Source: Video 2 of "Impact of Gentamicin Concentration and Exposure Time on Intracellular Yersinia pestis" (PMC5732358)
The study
The authors infect cultured mouse macrophages with Yersinia pestis, the plague bacterium, and test how the dose and duration of the antibiotic gentamicin, used to control bacteria outside the cells, affect the bacteria inside them.

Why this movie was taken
It is part of the baseline description of infection without gentamicin. Primary mouse peritoneal macrophages were infected at 3 bacteria per macrophage with strain YPA081 (CO92 background), which lacks the pCD1 plasmid encoding the Ysc type 3 secretion system. A companion movie uses a strain carrying pCD1. Bacteria express EGFP (green); macrophages are unlabelled and seen in the grey transmitted-light image. Extracellular bacteria were washed away before imaging. Live confocal microscopy, 40x objective, 37°C, 5% CO2; one field, one frame every 20 min from 1 h to 24 h post-infection (clock at lower left). The area of green signal per field was used to estimate bacterial number. Scale bar 10 µm.

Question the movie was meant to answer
Without gentamicin, what happens over 24 h to bacteria lacking this secretion system and to the macrophages they infect?

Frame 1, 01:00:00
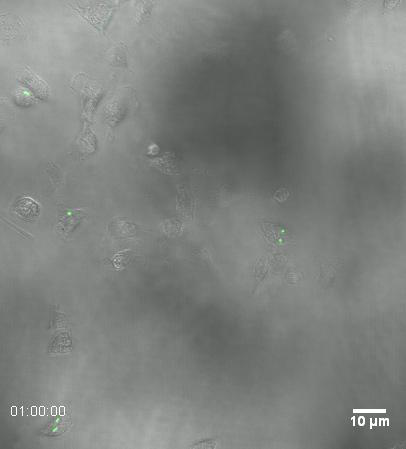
Peritoneal macrophages are professional phagocytes: they engulf bacteria into phagosomes, which normally acidify and fuse with lysosomes to kill the contents. Other work shows that Y. pestis can resist this, limiting acidification and surviving in a vacuole with help from regulators such as PhoP. Its pCD1-encoded Ysc system would normally inject Yop effectors that paralyse phagocytosis and promote macrophage death. This strain lacks that weapon, so the movie asks whether the bacteria can still persist and multiply within macrophages, and what that costs the host, with no gentamicin to act on bacteria inside or to suppress any that escape.

At 1 h the infection is sparse and at an early stage. Only about four of the roughly two dozen macrophages carry EGFP-expressing bacteria, each with one to a few compact spots or short rods, so most bacteria added at three per cell probably failed to attach or were washed away. The bacteria lie over or at the edges of cell bodies, consistent with recent uptake, though a single plane cannot exclude surface attachment. The macrophages look largely healthy: many are spread or elongated with granular cytoplasm, while a few are rounder. EGFP marks bacteria that retain the protein; it does not prove they are alive, so growth will be the better test.

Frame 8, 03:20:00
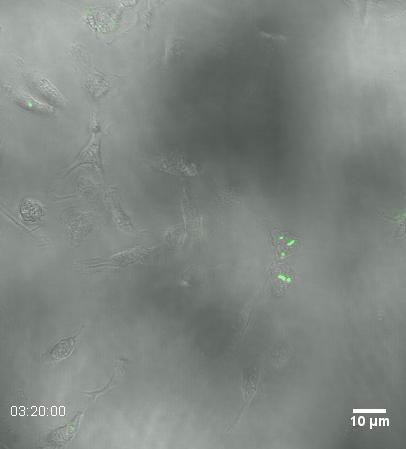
Over these 140 minutes the macrophages remain active hosts, while their bacterial loads begin to diverge. The infected macrophage at centre-right goes from two compact spots to about three spots or rods, consistent with slow division, although its count fluctuates on the way. Its lower neighbour shows several bright rods only in the last 20 minutes. That is too abrupt for growth, so these bacteria probably entered the focal plane, perhaps with recent uptake or carriage by a moving cell.

Elsewhere, one left-hand macrophage loses its spot between 1:40 and 2:20, and the one at lower left fades to a faint signal. Phagosomal killing could explain this, but so could bacteria drifting out of the single plane, so clearance is unproven.

The hosts spread and crawl: the rounded infected cell at upper left elongates while keeping its bacteria, and two uninfected neighbours draw apart along a thinning strand. This actin-dependent remodelling fits the absence of injected Yops; so far infection causes no obvious toxicity.

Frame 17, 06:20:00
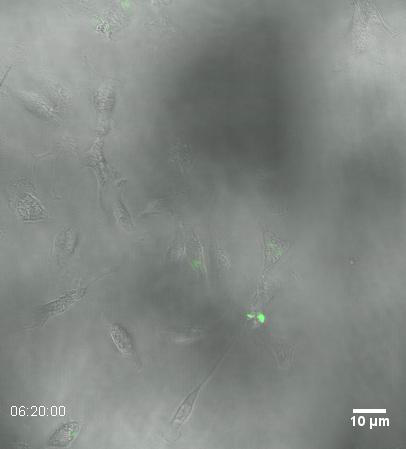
The infected macrophages now diverge. The lower of the two most heavily infected hosts gathers its scattered rods into a tight cluster between about 4:20 and 5:40, and the cluster then moves about 11 µm by 6:20, doubling the gap to the upper host's bacteria from roughly 12 to 24 µm. The cluster is bright and compact, which fits bacteria multiplying in one vacuole or several vacuoles drawn together along microtubules; overlapping rods cannot be counted, so growth remains likely rather than shown. At 5:20 a spindle-shaped macrophage about a cell length or more away already reaches this host with a long, thin process.

The upper macrophage holds two to four distinct bacteria until 5:40, then only dim, diffuse signal from 6:00, though the cell stays spread. Killing with loss or acid quenching of EGFP is possible, but so is movement out of the focal plane. The elongated infected host at upper left also loses its bacteria: its single spot weakens from 4:20 and is gone by 6:00, with the same two explanations. A central elongated macrophage acquires weak signal from 5:00.

The lower-left macrophage still shows faint signal, weakening the case for clearance there. Hosts keep crawling, including infected ones, so bacterial persistence has not yet visibly disabled them.

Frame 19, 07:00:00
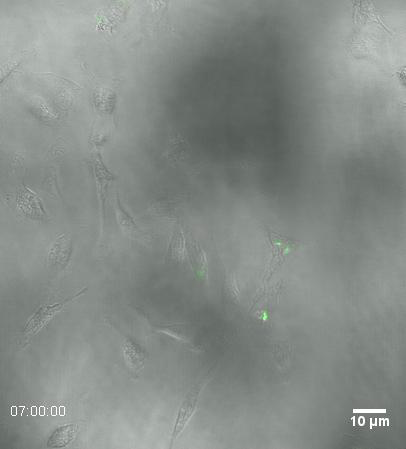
Bacteria persist in the upper centre-right macrophage: its signal stays dim at 6:40, but by 7:00 two distinct, bright bacteria reappear. Regrowth from killed or quenched cells could hardly restore them in 20 minutes. They most likely moved back into the focal plane as the host reshaped, which weakens the earlier suggestion of killing there.

The lower cluster fluctuates too, dimming sharply at 6:40 and brightening by 7:00 to a smaller area than at 6:20, so this interval offers no evidence of net growth. At 6:40 its bacteria lie along one side of a compact, granular, rounded body only about 5 µm across. This could be a crowded vacuole in a cell process or a shrunken host remnant, so the idea of an intact macrophage carrying the cluster is now less certain.

The central macrophage keeps its diffuse signal as it shifts slightly, while the lower-left cell loses its signal again. Uninfected neighbours still crawl and elongate, so there is no sign of general toxicity.

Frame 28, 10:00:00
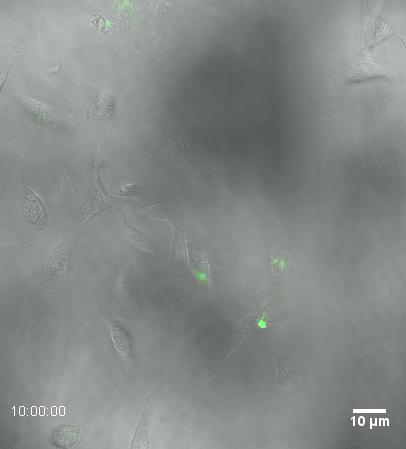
Host movement now brings a macrophage to the lower bacterial cluster. The spindle-shaped cell from below, with no visible bacteria, had already sent a long process toward it; between 7:20 and 8:40 its cell body follows along the same line, and it then abuts the cluster, which stays at its tip through 10:00. The small granular body beside the bacteria is no longer distinct, so this may be efferocytosis of an infected remnant. Macrophages clear dying cells in this way, and live bacteria inside a remnant could gain a new host, but a single plane cannot separate engulfment from contact. The cluster stays bright and compact, so its bacteria persist without clear further growth.

Two other hosts give better evidence for multiplication. In the central macrophage, EGFP signal strengthens from 8:20 to 10:00 at the same end of the cell after dimming at 7:20–7:40, and the granular macrophage cut off by the upper edge of the field, which only flickered before, now holds signal in every frame from 8:20. Other work places vacuole enlargement and the start of intracellular replication at about 8 h (PMC5821078), so the timing fits, though a focus shift could contribute. The upper macrophage shortens but keeps its bacteria without clear gain. Most other hosts keep crawling.

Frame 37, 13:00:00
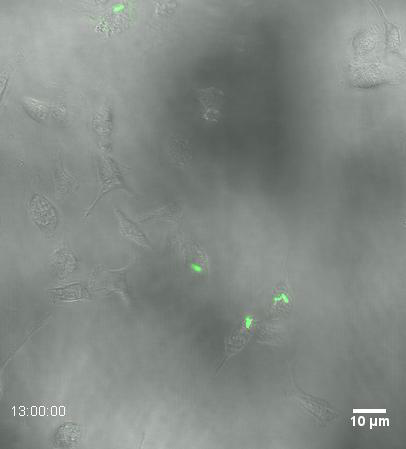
The macrophage that met the lower cluster handles it closely, but uptake is not settled. The bacteria move over its cell body by 11:00 and form an arc around a rounded, unlabelled space between 11:40 and 12:20, as if lining a roomy vacuole or surrounding a remnant. By 12:40–13:00, however, as the host narrows into a tailed spindle, the bacteria lie at its leading tip again and just beyond the visible cell body. They could sit in a thin, invisible part of the cell, or in a remnant that is held but not engulfed.

Multiplication remains uncertain here. The signal in all four bright hosts rises together at 11:00 and mostly falls back by 11:40, which points to a focus shift rather than growth. The central signal ends as one compact, rod-like patch, weakening my earlier case for replication there. The upper macrophage rounds up and shifts about 11 µm toward the lower one; its dim bacteria become a bright, bent chain of rods by 13:00, probably through refocusing, perhaps with some growth. The macrophage at the upper edge keeps its bacteria throughout and brightens by 13:00.

These hosts stay intact, and most neighbours keep crawling, so carrying bacteria for hours has not visibly killed them.

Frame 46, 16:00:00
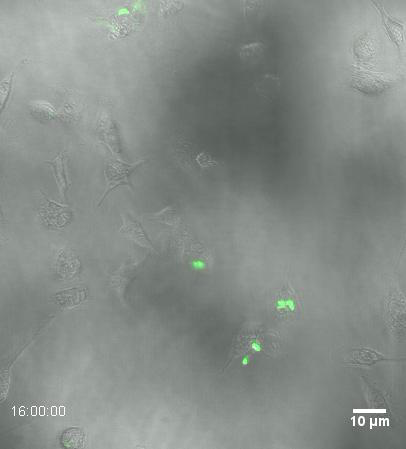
Two macrophages now give the clearest evidence for bacterial multiplication. In the upper of the two neighbouring hosts, the thin, bent chain of rods thickens by 13:40 and holds as a broader, lobed cluster, growing from about 13 to 22 µm² by 16:00 while the host barely moves. In the macrophage at the upper edge, EGFP area roughly doubles by 13:40–14:40 and stays well above its 13:00 level. Part of the jump at 13:20 is shared by all bright hosts, so focus contributes, but lasting gains fit division within vacuoles better than the earlier flickers did.

The lower macrophage still seems to be taking up infected debris. At 13:20 the cluster lies just beyond its tip; at 14:00 a bright, granular body is visible beside the bacteria, and by 14:20 it lies over the cell body with EGFP almost lost. Efferocytosis may be finishing only now. The signal vanishes at 15:00, then returns by 16:00 as a bright cluster plus a separate spot at the cell's lower edge, too fast for regrowth, so focus or movement is likely.

The central bacteria persist at about their 11:00 level. The lower-left host regains a spot at 15:20, and weak signal appears in a rounded macrophage at upper right, so hosts that look uninfected in one plane may not be. Loaded hosts remain intact, so growth has not visibly killed them.

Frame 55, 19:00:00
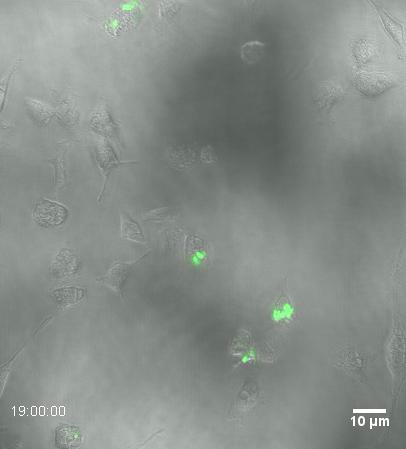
Intracellular multiplication now looks most convincing in the upper of the two neighbouring infected macrophages. Its lobed cluster dips in area at 17:00, then broadens from 17:20 to 19:00, reaching about 32 µm², until bacteria fill much of one side of the small, compact host. A gain that holds across several frames fits division in a vacuole that enlarges as bacteria accumulate, although a single plane cannot count them. In the central macrophage, the single patch resolves into two distinct lobes by 17:20 and its area rises by about half over the three hours; this fits modest growth, though the host outline also sharpens, so focus may contribute. The macrophage at the upper edge holds its large load after its earlier rise.

The lower macrophage cannot be scored. Its EGFP nearly vanishes at 17:20–17:40 as the host rounds up, returns at 18:00, peaks at 18:40 and ends as a smaller patch beside granular material at 19:00. Bacteria leaving and re-entering the focal plane as the cell changes shape explain this better than killing and regrowth. An uninfected-looking neighbour lies against it, and another crawls close by 19:00, so either could take up bacteria if they were released. The heavily loaded hosts remain visibly intact.

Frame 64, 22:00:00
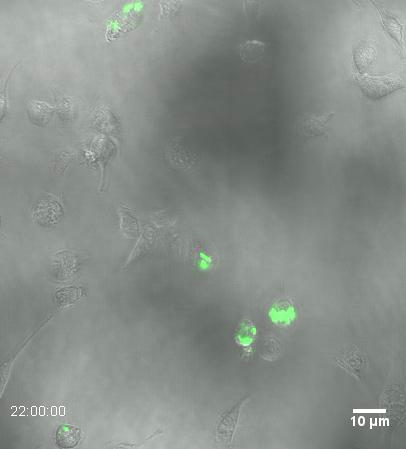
The lower of the two neighbouring infected macrophages now looks stressed and heavily loaded. By 19:20 it has rounded into a compact, granular body, granular material gathers at its edge from 20:40, and by 21:40 a small granular fragment carrying EGFP hangs from it. Rounding and shedding fit early death, but contraction around ingested debris could look the same. Its bacteria jump from a small patch to a broad crescent between 19:40 and 20:00, too fast for division, so they probably turned into the focal plane. They then spread further around the cell's periphery through 22:00, which fits some growth as well.

Multiplication continues in the other loaded hosts. In the upper macrophage the bacteria form a thick band spanning nearly the whole rounded cell, from about 32 to 51 µm² in three hours. The macrophage at the upper edge gains about a third. The central cell's bacteria dim at 19:40, then resolve into a rod and a lump that end somewhat larger than at 19:00, so growth there is slower or less certain.

Single EGFP spots outside cells at 19:40 and 21:00 could be free bacteria, but no escape is visible. The uninfected neighbour beside the loaded pair shows no transfer, and other hosts still crawl.

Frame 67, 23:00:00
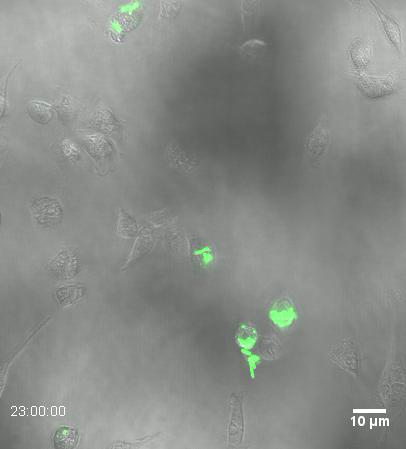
Bacteria now appear outside the lower macrophage's main body, the strongest sign of escape so far. The granular fragment shed from this host carries an EGFP spot at 22:20 and only weak signal at 22:40; by 23:00 a chain of bright rods reaches about 9 µm beyond the cell, with no clear host outline around it. Division cannot add so many rods in 20 minutes, and *Y. pestis* is non-motile, so they probably spilled from a ruptured fragment or vacuole, or came into focus within a thin remnant. Without gentamicin, released bacteria could keep growing. They lie against the uninfected neighbour, which could engulf them, but no uptake is visible.

The parent cell stays rounded and granular and still holds a bacterial crescent, so damage is likely but complete lysis is not shown. The upper macrophage remains intact with bacteria filling over half of it. The central cell's rod looks longer, consistent with modest growth, and most uninfected hosts look healthy.

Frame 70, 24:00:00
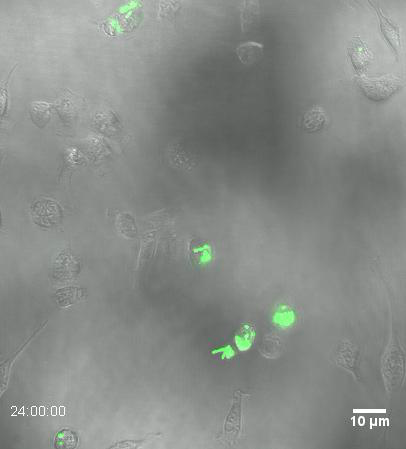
Bacteria outside the lower macrophage stay together as one group. The chain draws into a clump by 23:20, swings around the host away from the uninfected neighbour, and lies just clear of the host body with rods splayed out by 24:00. Non-motile bacteria moving together suggest that a membrane remnant, debris or adhesion between bacteria holds them, so my idea of a free spill is less certain. The neighbour has not visibly taken any up. The parent cell keeps its bacterial crescent and granular body without visible lysis.

A small EGFP spot is in focus again in the upper-right macrophage at 23:40 and 24:00. The same host showed weak signal intermittently from about 15:20, so this is probably a long-held, scarcely growing bacterium returning to the plane rather than new uptake. Brief spots between other cells at 23:40 suggest a few drifting bacteria. The lower-left host ends with two brighter spots.

The upper macrophage shows no gain this hour, while the central one rises slightly. Over 24 h the EGFP area in this field grows roughly eight- to fifteen-fold, depending on the brightness cutoff, and nearly all of it lies in or beside four hosts. Bacteria lacking pCD1 therefore persist and very probably multiply in a few macrophages, while most macrophages remain intact.

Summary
Macrophages engulf bacteria into phagosomes that normally acidify and kill. Other work shows *Y. pestis* blocks this, and that its vacuole enlarges and replication begins at about 8 h, with the Ysc system dispensable for intracellular survival (PMC5821078). At 1:00, about four of roughly two dozen macrophages carried one or two EGFP-expressing bacteria each. Two lightly infected hosts on the left lost their spots, by 2:20 and by 6:00. Until about 13:00, signals flickered as hosts crawled through the single focal plane, so early growth or killing could not be separated from focus. One macrophage reached a bacterial cluster beside a granular body at 5:20–8:40 and probably engulfed it only by about 14:20. Its upper neighbour gave the best evidence of multiplication: a thin chain at 13:00 became a lobed cluster by 16:00 and filled over half of the rounded host by 22:00–24:00. A macrophage at the upper edge gained strongly from about 13:00, and the central one more slowly. The lower host rounded by 19:20 and shed a fragment by 21:40; bacteria lay outside its main body at 23:00–24:00. Most macrophages stayed intact, many still crawling.

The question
The movie answers partly. Without gentamicin, bacteria lacking pCD1 persist for 24 h and very probably multiply inside a minority of macrophages: EGFP area rises roughly eight- to fifteen-fold over the movie, and from 13:20 to 23:00 it doubles about every 6 h (about 5 h in the upper host). Because overlapping rods merge and one plane misses bacteria, these are not counts. Most macrophages survive in outline, including the fullest ones, though loaded hosts round up and the lower one looks damaged from about 19:20. Host death is not measured without a viability dye. In the companion field with pCD1, long bacteria appear between the cells by about 13 h and crowd the spaces by 21–24 h, whereas here almost all signal stays in or beside hosts. That field began with far more bacteria and used another reporter, so the contrast cannot be assigned to the secretion system.

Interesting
1. Hosts differ in permissiveness. The upper macrophage fills with bacteria, while the lower-left one shows only two spots at 24:00 and two others lost theirs. Macrophage activation state or initial dose could explain this. Moderately sure; test with z-stacks, a division reporter and markers of activation and phagosomal pH.

2. An infected remnant may pass bacteria to a new host. The cluster met by a macrophage at 8:40 lies over its body at 11:00–12:20, beyond its tip at 13:00–13:20, and over its body again by 14:20. That suggests slow efferocytosis, but a single plane leaves it uncertain. Test with a membrane dye and phosphatidylserine labelling, then block uptake with annexin V.

3. Bacteria leave the lower host's main body as a cohesive group at 23:00–24:00, moving together although non-motile. A membrane remnant or bacterial adhesion could hold them. Fairly sure they lie outside the main body, unsure whether they are truly extracellular. Test with antibody to *Y. pestis* without permeabilization, a membrane dye and late gentamicin.

